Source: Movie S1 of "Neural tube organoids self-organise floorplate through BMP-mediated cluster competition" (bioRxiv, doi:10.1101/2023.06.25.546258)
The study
The authors grow neural tube organoids, each from a single mouse embryonic stem cell (R1 line) in Matrigel, give an 18-hour pulse of retinoic acid from Day 2, and study how the floorplate, marked by the transcription factor FOXA2, forms without a notochord.

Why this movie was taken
It is part of the live description of FOXA2 expression in retinoic-acid-treated organoids with no further perturbation. The cells carry a FOXA2-Venus fusion at the endogenous locus (green, FOXA2 protein) and H2A-mCherry in Rosa26 (magenta, all nuclei). Single merged panel; each frame is a maximum-intensity z-projection of a light-sheet stack (3 µm steps). Stacks were taken every 15 min from Day 3, starting 6 h after retinoic acid removal; imaging runs lasted 48-75 h. No clock or scale bar is visible in the two frames checked, and the exact time per movie frame is not stated.

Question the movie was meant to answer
Where and when is FOXA2-Venus seen in the organoid, and does its level or spatial distribution change over time?

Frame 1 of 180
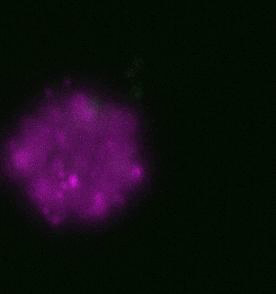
This organoid is a small ball of neural progenitors grown from one mouse embryonic stem cell, in which such cells typically form a polarised epithelium around a lumen. In the embryo, the notochord secretes Sonic hedgehog, and the overlying ventral midline cells respond by switching on FOXA2, which commits them to floorplate and helps them make Sonic hedgehog themselves. Here there is no notochord, and the retinoic acid pulse bathed every cell alike, so any localised floorplate would have to arise from interactions among the cells. FOXA2-Venus, fused to the endogenous gene product, reports the protein itself, while H2A-mCherry marks every nucleus.

About six hours after retinoic acid removal, the organoid is a compact, roughly round, slightly lobed mass, and FOXA2 protein is at or below detection in nearly all its cells. The only hint within it is a very weak Venus haze near one edge, too faint to call expression; the dim patch just outside lacks H2A signal, so it is probably autofluorescent debris. A few small, intense H2A spots probably mark condensed chromatin, in dividing or dying cells. The projection blurs nuclei together, so neither a lumen nor cell arrangement can be judged. The organoid therefore starts without a visible floorplate domain.

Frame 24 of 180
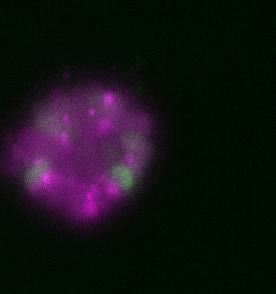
FOXA2 protein is now accumulating in scattered cells rather than in one floorplate-like domain, although every cell received the same retinoic acid pulse. Weak Venus haze first appears in the interior, and by about frame 9 it sharpens into a single distinct patch of roughly nuclear size. Around frames 13-15 this patch rounds up and gives way to two patches of nearly equal brightness, which separate to opposite flanks within about two frames and persist to the current frame, one now brighter than the other. The best reading is that one early FOXA2-positive cell divided and both daughters kept FOXA2. No condensed H2A figure is resolved at that spot, however, so two overlapping nuclei drifting apart remain possible. Fainter patches around the periphery look like independent starts.

This uneven onset suggests that cells differ in their readiness to activate *Foxa2*, perhaps through chromatin state, cell cycle or local signals. Transcription probably began earlier, since the fusion must be made and mature before it glows. Most cells remain low.

The organoid also looks rounder, and its dimmer H2A centre is compatible with nuclei surrounding a lumen, though this is not conclusive.

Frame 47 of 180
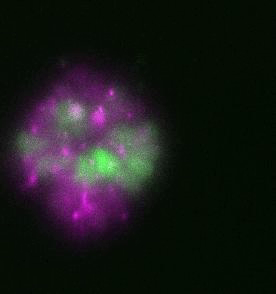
FOXA2 is now rising strongly in a few cells and weakly in many more, so the organoid holds a graded mix of expressers rather than one uniform domain. The bright flank patch gains Venus steadily, roughly doubling. Dimmer nucleus-sized patches appear across the organoid, and a broader weak signal builds along the same flank, while one pole stays largely FOXA2-low. FOXA2 activating its own gene could amplify early differences; Sonic hedgehog from the early expressers might recruit neighbours, but neither is tested here.

The second early patch resolves into two units around frames 32-33, perhaps by division. One of them moves inward and brightens, while the other stays dim nearer its flank. Later the brightest patch shifts toward the inward-moving unit, until by about frame 44 they abut or overlap beside the weaker flank cells. This may be the start of clustering through cell movement, but organoid rotation could superimpose patches at different depths, and new expression between them would also narrow the gap. The dim H2A centre is no longer evident, so my earlier lumen hint is weaker.

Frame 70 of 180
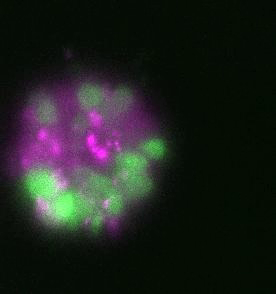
FOXA2-high cells now gather along one side of the organoid, turning a scattered mix into a lopsided, still uneven pattern. The brightest patch dims and spreads around frame 51, and by frame 52 bright FOXA2-positive units stand on either side of a gap. If frames are 15 min apart, this is too quick for new protein alone, so division of the brightest cell, movement or turning of the organoid must contribute. The gap fills, reopens, then closes into an arc by about frame 61. The arc now resolves into nucleus-sized units, two especially bright, while weaker expressers remain isolated at the opposite pole. Total Venus has also risen about 1.5-fold while neighbours stay low, as expected if self-activation or Sonic hedgehog signalling sharpens differences, though neither is tested here.

The arc occupies the formerly FOXA2-low pole, so cells moved, the organoid turned, or new cells switched on; the projection cannot separate these. Because the groups parted again, the earlier abutment was not lasting clustering.

Intense H2A bodies cluster centrally, some fragmented. They could be mitoses near an inner surface or dying cells in a lumen; the small fragments favour some death.

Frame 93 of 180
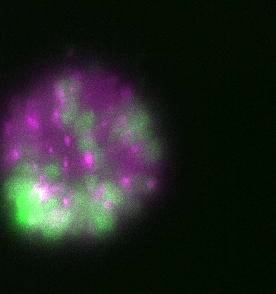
The organoid is now splitting its arc of FOXA2-positive cells into a dominant group and a weaker second one. The two strongest expressers form a short band at one end of the arc, resolve again into compact, nucleus-sized units, and then merge into one bright patch on the same flank. Meanwhile, between about frames 76 and 82, cells at the arc's other end separate from it and gather on the far flank, where they stay as a distinct, moderately FOXA2-positive group to the current frame. The stretch of arc between them stays moderate or dims. The dominant group keeps its place, so it looks more persistent than the earlier transient abutment. Cells may be adhering or moving together, or self-activation may be raising FOXA2 locally; overlap in the projection could add to the brightness, and its core is too near the display ceiling to rank.

A loose string of weak expressers also runs from the opposite pole into the interior, so low FOXA2 has been neither extinguished nor gathered in. The central H2A cluster has broken up into scattered bodies, some beside the FOXA2-high cells, leaving mitosis or death unresolved. The organoid has enlarged slightly, consistent with continued proliferation.

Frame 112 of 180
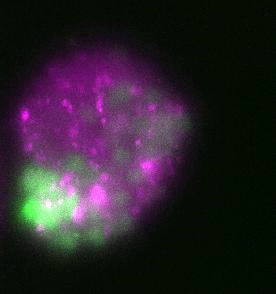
The organoid is now resolving its mixed pattern in favour of one FOXA2 domain, as its second group starts to lose FOXA2. Around frames 98-106 the string of weak cells shifts onto the far-flank group, so these expressers first draw together. From about frame 105 the combined group then dims by roughly a third and loses its nucleus-sized units, although its H2A signal does not fall, which argues for loss of FOXA2 rather than loss of cells or sinking in depth. The persistent flank group stretches into a band, briefly separates into several nucleus-sized units, then re-forms as a broader cluster, and its summed Venus is maintained. Bleaching therefore does not explain the difference. The adjoining arc dims to a few modest expressers, leaving a large FOXA2-low cap.

High expressers may sustain FOXA2 together through self-activation, Sonic hedgehog and adhesion, while the smaller group loses it through protein turnover, dilution by division or an inhibitory signal. Some arc cells may instead have joined the main cluster.

Large, intense H2A bodies repeatedly appear along the cluster's inner border. They could be mitoses at an apical surface or dying cells; the small fragments still favour some death. The organoid grows and becomes less round.

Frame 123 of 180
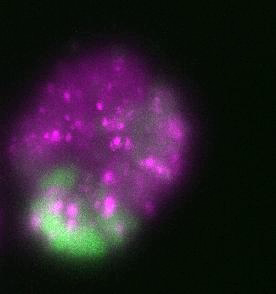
The dominant FOXA2 group is holding together while it reshapes from a compact cluster into a curved domain along the organoid's outer border. FOXA2-high cells first open around a less bright interior, then form a crescent, and the strongest Venus passes from the original flank toward the adjacent pole. The peak is no brighter, so this looks more like rearrangement than a surge in expression. The far-flank group keeps nearly the same bearing over the interval, so turning of the whole organoid in the image plane does not readily explain the displacement; the FOXA2-high cells themselves probably shift or adjust their levels along the border.

Moderate expressers remain at the crescent's inner tip and just beyond its other end, perhaps joining, leaving or losing FOXA2. The far-flank group is still recognisable as a separate patch but continues to dim, so its FOXA2 is being lost gradually rather than switched off at once.

Intense H2A bodies repeatedly line the crescent's concave side. This would fit apical mitoses in an epithelium curving around a lumen, but dying cells remain possible and no lumen is resolved.

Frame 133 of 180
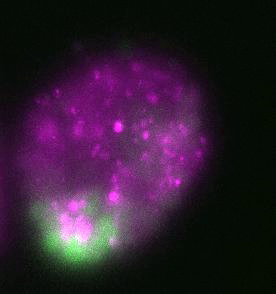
The FOXA2 domain is consolidating at one pole, where the crescent tightens into a compact cup. The separate moderate expresser at its inner tip spreads and loses distinctness, while cells at the other end now form a brighter arm of the cup. Peak Venus does not rise, so the domain is probably being maintained and reshaped, with cells joining, moving or adjusting FOXA2 at its margins. A round FOXA2-positive unit appears briefly at the inner border, then dims or is lost by overlap, so this edge is still unsettled. The domain stays at the same pole, arguing against continued turning in the image plane. The far-flank group keeps fading, losing about a quarter of its Venus brightness over the interval while H2A there is unchanged, so FOXA2 is still being extinguished in a tissue that remains present.

Intense H2A bodies crowd into the cup's hollow. Successive apical mitoses could produce this, but the persistent, clumped material also fits dying cells collecting in a lumen. Their overlap with Venus may come from the projection, so it does not show that they contain FOXA2.

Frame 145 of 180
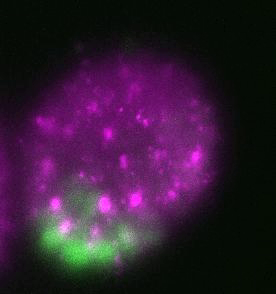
The FOXA2-positive cells are staying together at the same pole but spreading from a compact cup into a broader, shallower crescent along the outer border. The brightest Venus resolves into adjoining, roughly nucleus-sized units, with moderate expressers extending the arm toward the far flank. Because peak Venus changes little, the domain is probably widening by rearrangement, division or recruitment of neighbours, rather than by a surge in FOXA2. The far-flank haze weakens further. Some weak Venus remains on the inner side, perhaps in cells at another depth, so the inner boundary is still soft.

The clump of intense H2A material breaks up into separate bodies, several lining the domain's inner side. This weakens my earlier suggestion of dying cells collecting in a lumen and better fits mitoses coming and going at an apical surface. Beside the domain, an elongated body is followed by two separate ones, as a division would produce, though the sampling is too coarse to confirm it. Some death remains possible.

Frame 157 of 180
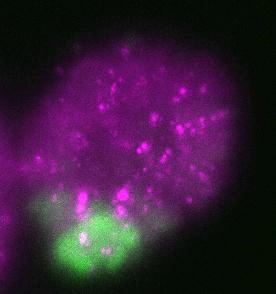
The FOXA2 domain is thickening inward at the same pole, changing from a shallow crescent into a compact mass. The crescent first becomes more continuous, then resolves into three lobes. The middle lobe extends inward, and all three draw together. The area of strong Venus nearly doubles, whereas peak Venus ends little changed and the domain's summed signal rises only slightly, so this probably reflects cells packing, shifting in depth or evening out their FOXA2 more than a surge in expression. The weak inner expressers end up as a dim patch on the adjacent flank, outside the strong domain, so intermediate cells have still not been fully sorted or switched off. The far-flank group is now only a trace of haze.

Large H2A bodies remain along the domain's inner side, facing an H2A-dim region that may be lumen. Some appear to persist through the interval, which would be long for one mitosis if successive frames are 15 min apart, so my previous preference for mitoses was too strong; dying cells are again plausible. A small H2A body moves to the domain's outer edge by frame 155, but a similar body, then a close pair, lies back within the domain in the next two frames. Debris moving between cells is possible, but expulsion is not shown.

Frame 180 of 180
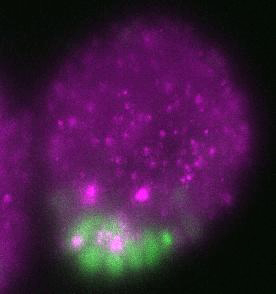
The organoid ends with one FOXA2 domain that has held its pole and now widens along the outer border. Its mass loosens into nucleus-sized units, several surrounding intense H2A bodies, with a new arm extending to one side. Most of the domain is no brighter, so packing, division or movement probably reshapes it more than rising FOXA2 does. Faint expressers still flank it, while the last haze on the far flank sinks close to background. Overall, scattered, uneven onset gave way to two separate groups, of which one kept FOXA2 and the other lost it in place; the mechanism is untested here.

Late on, a small, very bright Venus body appears at the arm's tip, then dims. Without matching intense H2A it is unlikely to be mitotic; a shrinking, dying cell or autofluorescent debris is plausible.

Two intense H2A bodies seem to remain on the domain's inner side through nearly the whole interval, favouring dying cells over single mitoses, although successive divisions could mimic this. Those within the domain may be debris in a small cavity or overlap in depth.

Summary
This organoid breaks symmetry without a notochord: cells given the same retinoic acid pulse first differ in FOXA2, then form two separate FOXA2-positive groups, of which only one survives. Times assume one 15-min stack per movie frame, which is unconfirmed. At frame 1 (about 6 h after retinoic acid removal), FOXA2-Venus is essentially undetectable. A single patch appears by frame 9 (2 h into imaging) and probably divides at frames 13-15. By frame 24 (6 h) several patches are visible, and by frames 47-70 (12-17 h) many cells express FOXA2 at unequal levels and gather into an arc. Between frames 76 and 82 (19-20 h) the arc separates into a dominant group and a weaker one on the far flank. From about frame 105 (26 h) the far-flank group fades over some 10-15 h, although its H2A signal remains. Meanwhile the dominant domain keeps its summed Venus, changes shape and stays together at one pole to frame 180 (45 h) as the organoid grows. FOXA2 self-activation, Sonic hedgehog signalling, adhesion and inhibition of the weaker group could together produce this sequence, but the movie tests none of them. Some cells also move together, so sorting contributes at least locally, though without tracking its share cannot be measured.

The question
FOXA2-Venus changes in both level and distribution. It is near background at frame 1, scattered at frame 24, widespread but uneven at frames 47-70, divided into a strong and a weak group by about frame 82, and restricted to one domain once the weak group has faded. Total Venus peaks around frames 90-97 and then falls, mainly outside the dominant domain. Its brightest cells sit at the display ceiling from about frame 73 to 120, so their true peak is unknown; they look dimmer at the end, when depth or bleaching could contribute. Faint expressers remain beside the final domain. The movie answers clearly that scattered expression becomes a single domain, and that a second group loses FOXA2 in place. It answers only partly when and where: frame timing is unconfirmed and the projection hides depth and apicobasal position. Of two comparable organoids from the same study, one likewise loses extra clusters and the other merges its clusters, so this route is not unique but not universal.

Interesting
1. The FOXA2-positive area shrinks while the organoid grows. Projected organoid area increases about threefold over the movie (diameter about 1.8-fold), yet FOXA2-positive area falls by roughly half between frames 70 and 180, from about 60% of the organoid to about 15%. Extinction of the far-flank group is a visible part of this. Slow division may add to it: in chick floorplate, mitoses are rare where FOXA2 is high and FOXA2 restrains mTOR-driven proliferation (PMC6773814). Lineage tracing with EdU labelling could separate these.

2. Large, intense H2A bodies recur beside or within the domain, notably at frames 112, 145 and 180. They could be dying cells, linking death to boundary refinement, or repeated apical mitoses, which would be surprising if this domain divides as little as chick floorplate. Confidence in either is low. Phospho-histone H3, cleaved caspase-3 and apical ZO-1 staining would distinguish them, and caspase inhibition would test a role.

3. The far-flank group's peak brightness halves roughly every 4-6 h while the dominant domain keeps its total. Growth alone would dilute FOXA2 more slowly than this, so these cells have probably stopped replacing the protein, perhaps under an inhibitory signal from the larger domain. Removing or ablating the dominant group before frame 105 would show whether the second group is then rescued. A neighbouring organoid, evident from about frame 112, arrives too late to explain the early lopsidedness.

